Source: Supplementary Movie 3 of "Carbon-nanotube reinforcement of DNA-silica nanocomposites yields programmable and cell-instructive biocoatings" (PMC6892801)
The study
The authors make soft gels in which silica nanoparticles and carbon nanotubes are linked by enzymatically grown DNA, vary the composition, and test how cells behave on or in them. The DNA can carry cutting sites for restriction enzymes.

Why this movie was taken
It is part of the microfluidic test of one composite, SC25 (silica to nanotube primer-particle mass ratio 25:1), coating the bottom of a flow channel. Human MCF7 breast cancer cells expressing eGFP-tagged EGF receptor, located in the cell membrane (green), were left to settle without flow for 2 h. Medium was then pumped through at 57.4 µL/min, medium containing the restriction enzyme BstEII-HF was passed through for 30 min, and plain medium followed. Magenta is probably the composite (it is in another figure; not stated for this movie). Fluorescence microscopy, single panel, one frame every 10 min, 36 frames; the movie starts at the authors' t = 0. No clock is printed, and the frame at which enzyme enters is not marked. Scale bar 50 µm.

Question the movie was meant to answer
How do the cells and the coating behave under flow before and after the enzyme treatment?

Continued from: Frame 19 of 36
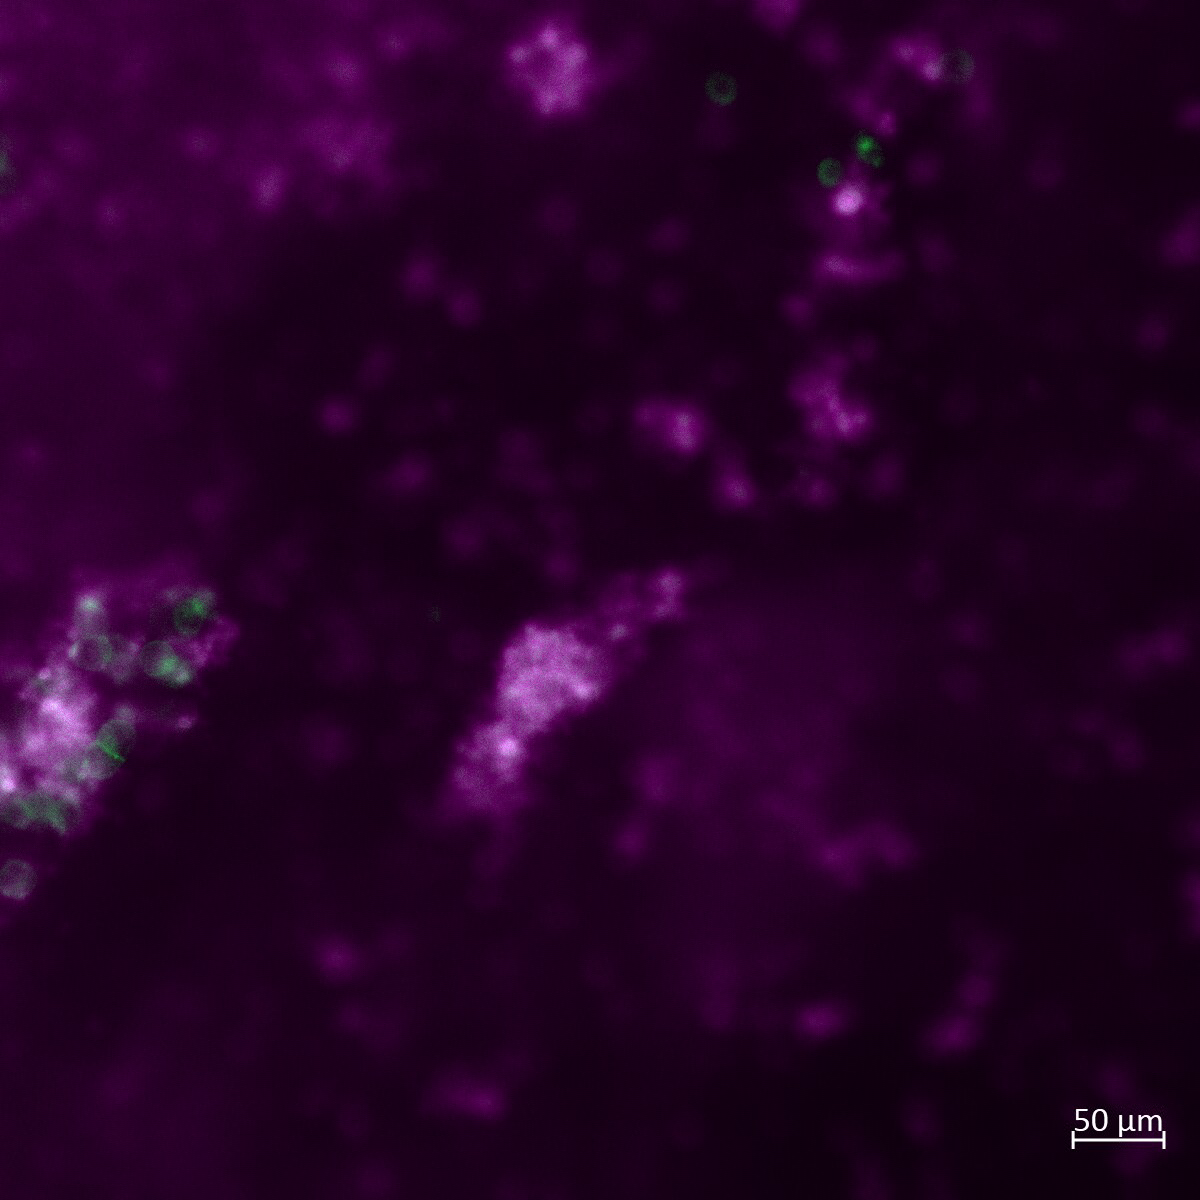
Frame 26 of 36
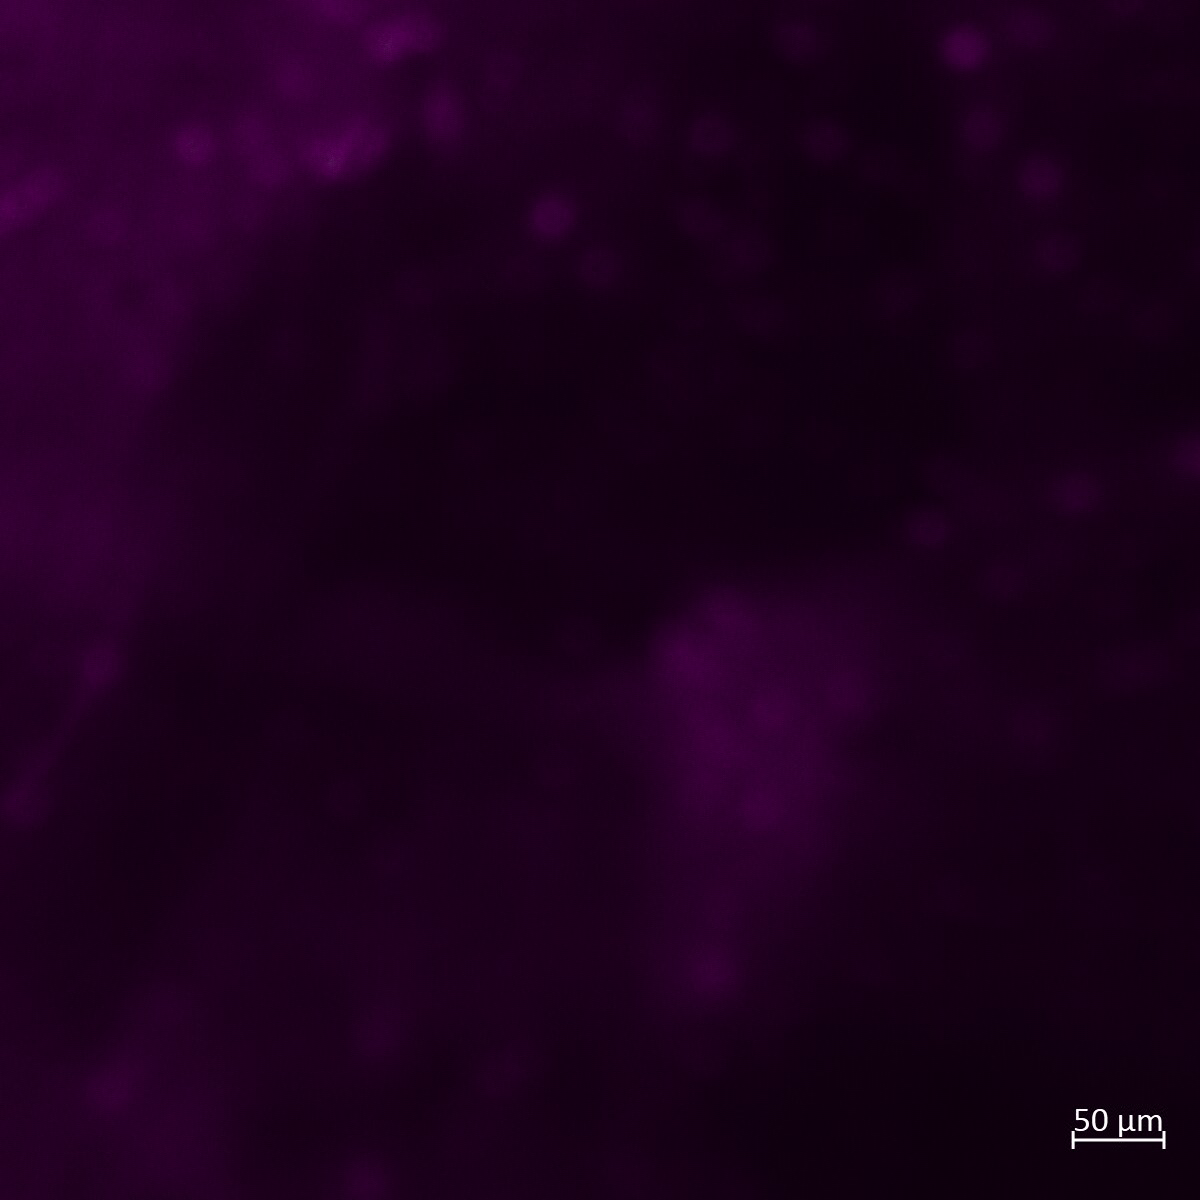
The imaged channel floor clears in abrupt steps until no EGFR-labelled cell is visible. The two fragments are firmly lodged: they move only about 3 µm between 180 and 210 minutes, and the paired cells keep their EGFR-rich border. By 220 minutes both fragments and the raft's cells are gone, leaving one faint cell beside a composite piece at the field's edge. Many low-lying lumps survive that step but have crept about 6–20 µm, mostly along the general heading the sheet took before it tore, while the diffuse patches barely move; this looks like drag on loosely held residue. The remnants then hold still until 240 minutes, and by 250 that cell and most recognisable lumps have been lost or replaced.

Cells and gel disappear in the same interval, consistent with cells leaving on their support, though the departure itself was not captured. Long holds between sudden losses suggest the last DNA or nonspecific anchors failing together, or flow surges such as a medium switch; steady erosion would be more gradual. Diffuse patches persist, probably residual composite, perhaps on another plane. The remaining lumps are themselves out of focus, so a dim cell lying on the floor could go unseen, but the brightly labelled raft and its cells have clearly gone.

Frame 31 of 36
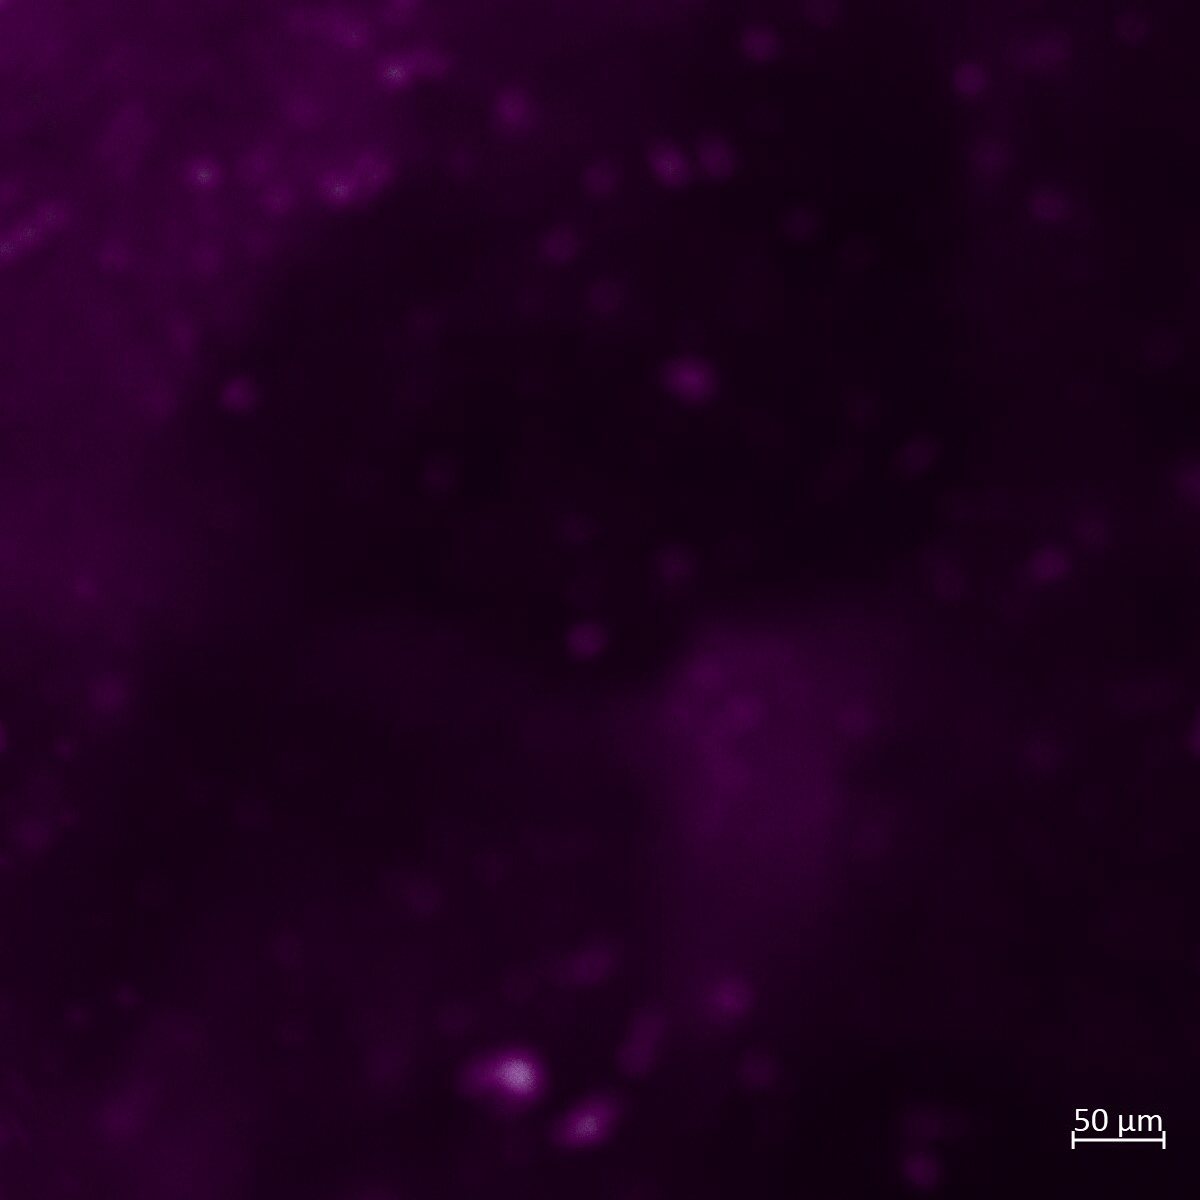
The channel has lost its cells and is in a late washout phase, in which anchored residue stays put while loose composite fragments come and go. The diffuse patches and the lumps among them persist through all 50 minutes, so what is left withstands the flow. A uniform shift of about 14 µm between 280 and 290 minutes is probably stage movement, not renewed gel creep.

At 260 minutes a beaded train of lumps spans about 450 µm. By 270 it has gone, apart from one lump that apparently sticks and remains to 300. The beads may be gel pieces still joined by uncut DNA or nanotubes, or separate pieces lined up by flow. Their round outlines suggest they had lodged briefly, since freely carried pieces should smear. At 300 minutes fresh fragments arrive, probably shed upstream.

No EGFR rim returns. The pale centres of the brightest lumps could be adhering cell material, but signal bleed-through is equally possible.

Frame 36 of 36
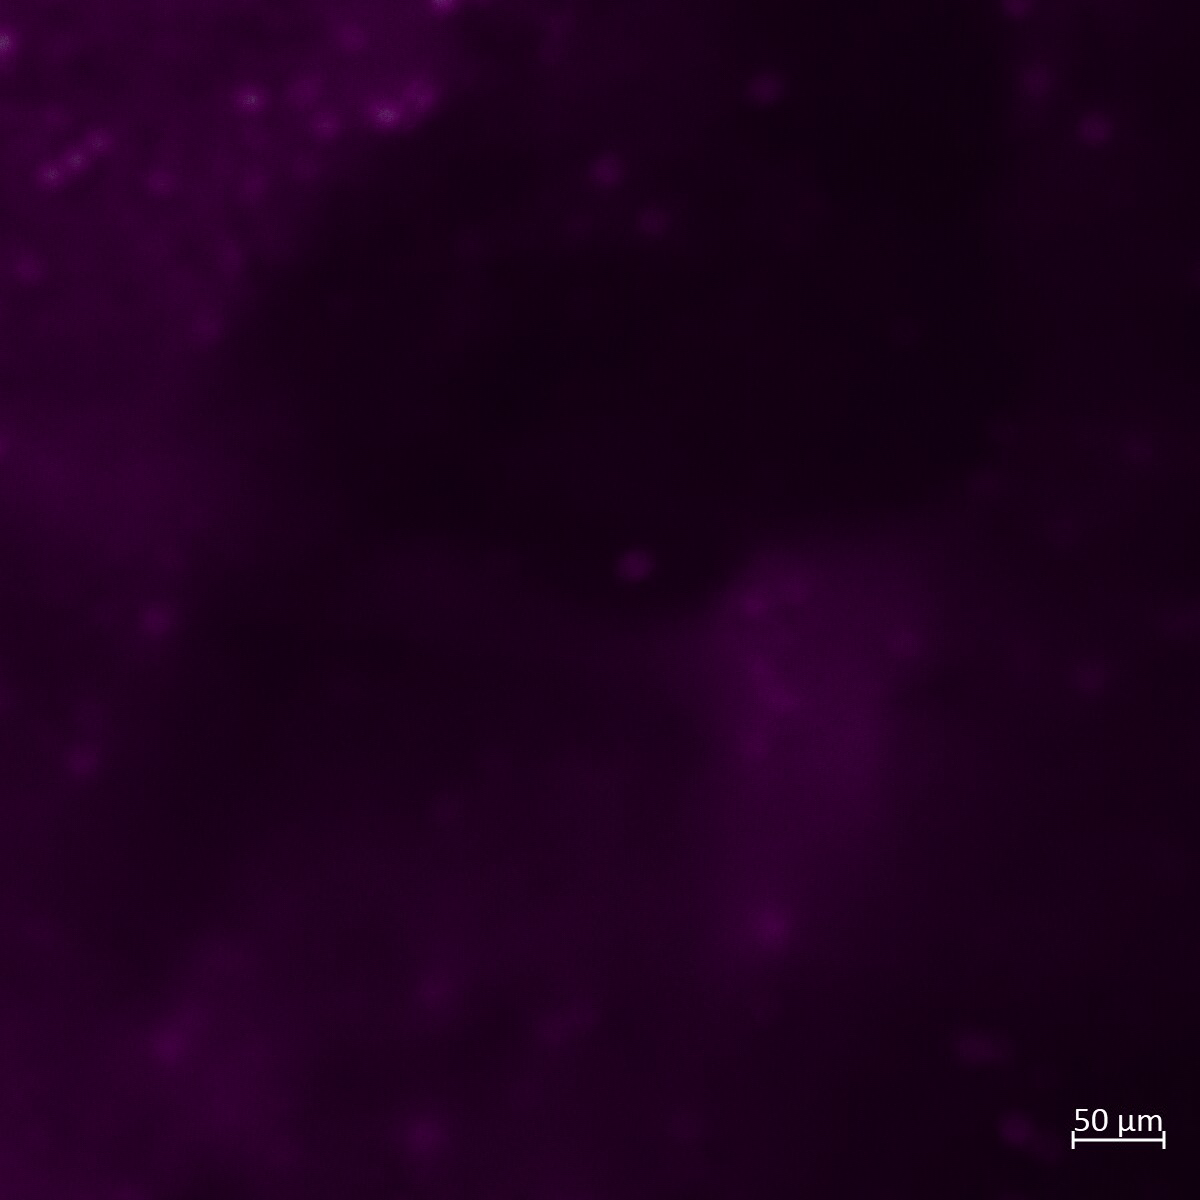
The imaged channel floor has reached a stable end state with no visible cells, the remaining composite anchored firmly enough to withstand the flow. The fragments that arrived at 300 minutes, including the brightest two, are gone by 310, so they had lodged only briefly. The fixed lumps and diffuse patches then keep their arrangement to the end. Between 330 and 340 minutes all of them move together by about 50 µm without changing spacing, unlike the uneven stretching before the tear, so this is probably stage movement.

No EGFR-outlined cell reappears, and no large new fragments lodge, suggesting that the loose gel upstream is largely exhausted. The residue may be held by uncut DNA or by silica and nanotubes adsorbed directly to the channel.

Overall, two hours without loss despite one small early slide, a reversal and accelerating creep, then tearing and joint loss of gel and cells, fit BstEII weakening the DNA links until drag could remove the support. Without an enzyme mark or an enzyme-free control here, flow-driven failure is not excluded, and the fate and viability of the released cells are not shown.

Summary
Silica particles and carbon nanotubes joined by DNA form a soft gel that supports MCF7 cells, so its DNA links and the cells' contacts together resist whatever flow they meet. For about 120 minutes there was no mass loss: cells and gel slid together by about 7 µm in the first 40 minutes, then cells only shuffled by a few micrometres; EGFR outlined mostly round cells and a few new cell–cell contacts formed. From 120 to 140 minutes gel and cells moved together in nearly the opposite direction, roughly undoing the first slide, while the gel's darkest areas deepened. The movement then accelerated, and by 170 minutes the sheet had torn, with clustered cells along its ragged edge. By 180 minutes most cells were gone, though lodged gel fragments, one carrying about ten cells, held until 210. Both had left by 220, and no cell was visible by 250. Sparse residue stayed to 350 minutes while loose pieces lodged and left.

BstEII cutting DNA links until the network lost connectivity is the likeliest explanation. Cells remained on torn pieces, so their contacts probably outlasted much of the gel's cohesion.

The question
Partly answered. Frames 1–11 show that cells and coating stay for 100 minutes, with one small shared slide and limited local rearrangement under whatever flow they met. Frames 13–15 show a coordinated move back, frames 15–17 accelerating creep, and frames 18–19 tearing and loss of most cells with the coating. Lodged fragments persist through frame 22 and are gone at 23; the last visible cell is gone at 26, and frames 26–36 show residual composite without visible cells. The sequence fits enzyme-triggered release. However, enzyme entry is not marked, no enzyme-free control is shown, and flow start cannot be identified, so "before" and "after" enzyme remain inferred. The early slide and its reversal could reflect flow changes or drift, and purely mechanical failure is possible. The movie does not show whether released cells survive.

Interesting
First, cells left with their support and, on the raft, stayed paired across an EGFR-rich border for at least 30 minutes. Cell–gel and cell–cell adhesion may therefore survive release, allowing clusters to be harvested. Confidence is moderate, since departures fell between frames. Faster imaging, collected effluent, E-cadherin and integrin staining, and a viability dye would test this.

Second, most cells stayed round through two hours of settling plus more than two of recording. Softness need not be the cause: in the authors' other movies many cells stay round for 24 h on PLL, while many flatten on dried SC50, but only after about five hours. Ligand supply and time are therefore as plausible as stiffness. The roundness is clear, its cause uncertain. Comparing fresh, dried and fibronectin-coated gels over longer times, with paxillin and actin imaging, would separate these.

Third, at 170 minutes the giant cell showed a curved EGFR-rich membrane around a pocket at its edge, suggesting a vacuole or a neighbour pressing into or being engulfed by it. Confidence is low: one cell, one focal plane, one frame, and the pocket lies on the other side from the EGFR-poor compartment seen earlier. Confocal stacks with nuclear and lysosomal dyes would identify it; ROCK inhibition, which blocks the start of entosis (PMC9402552), would test that route.

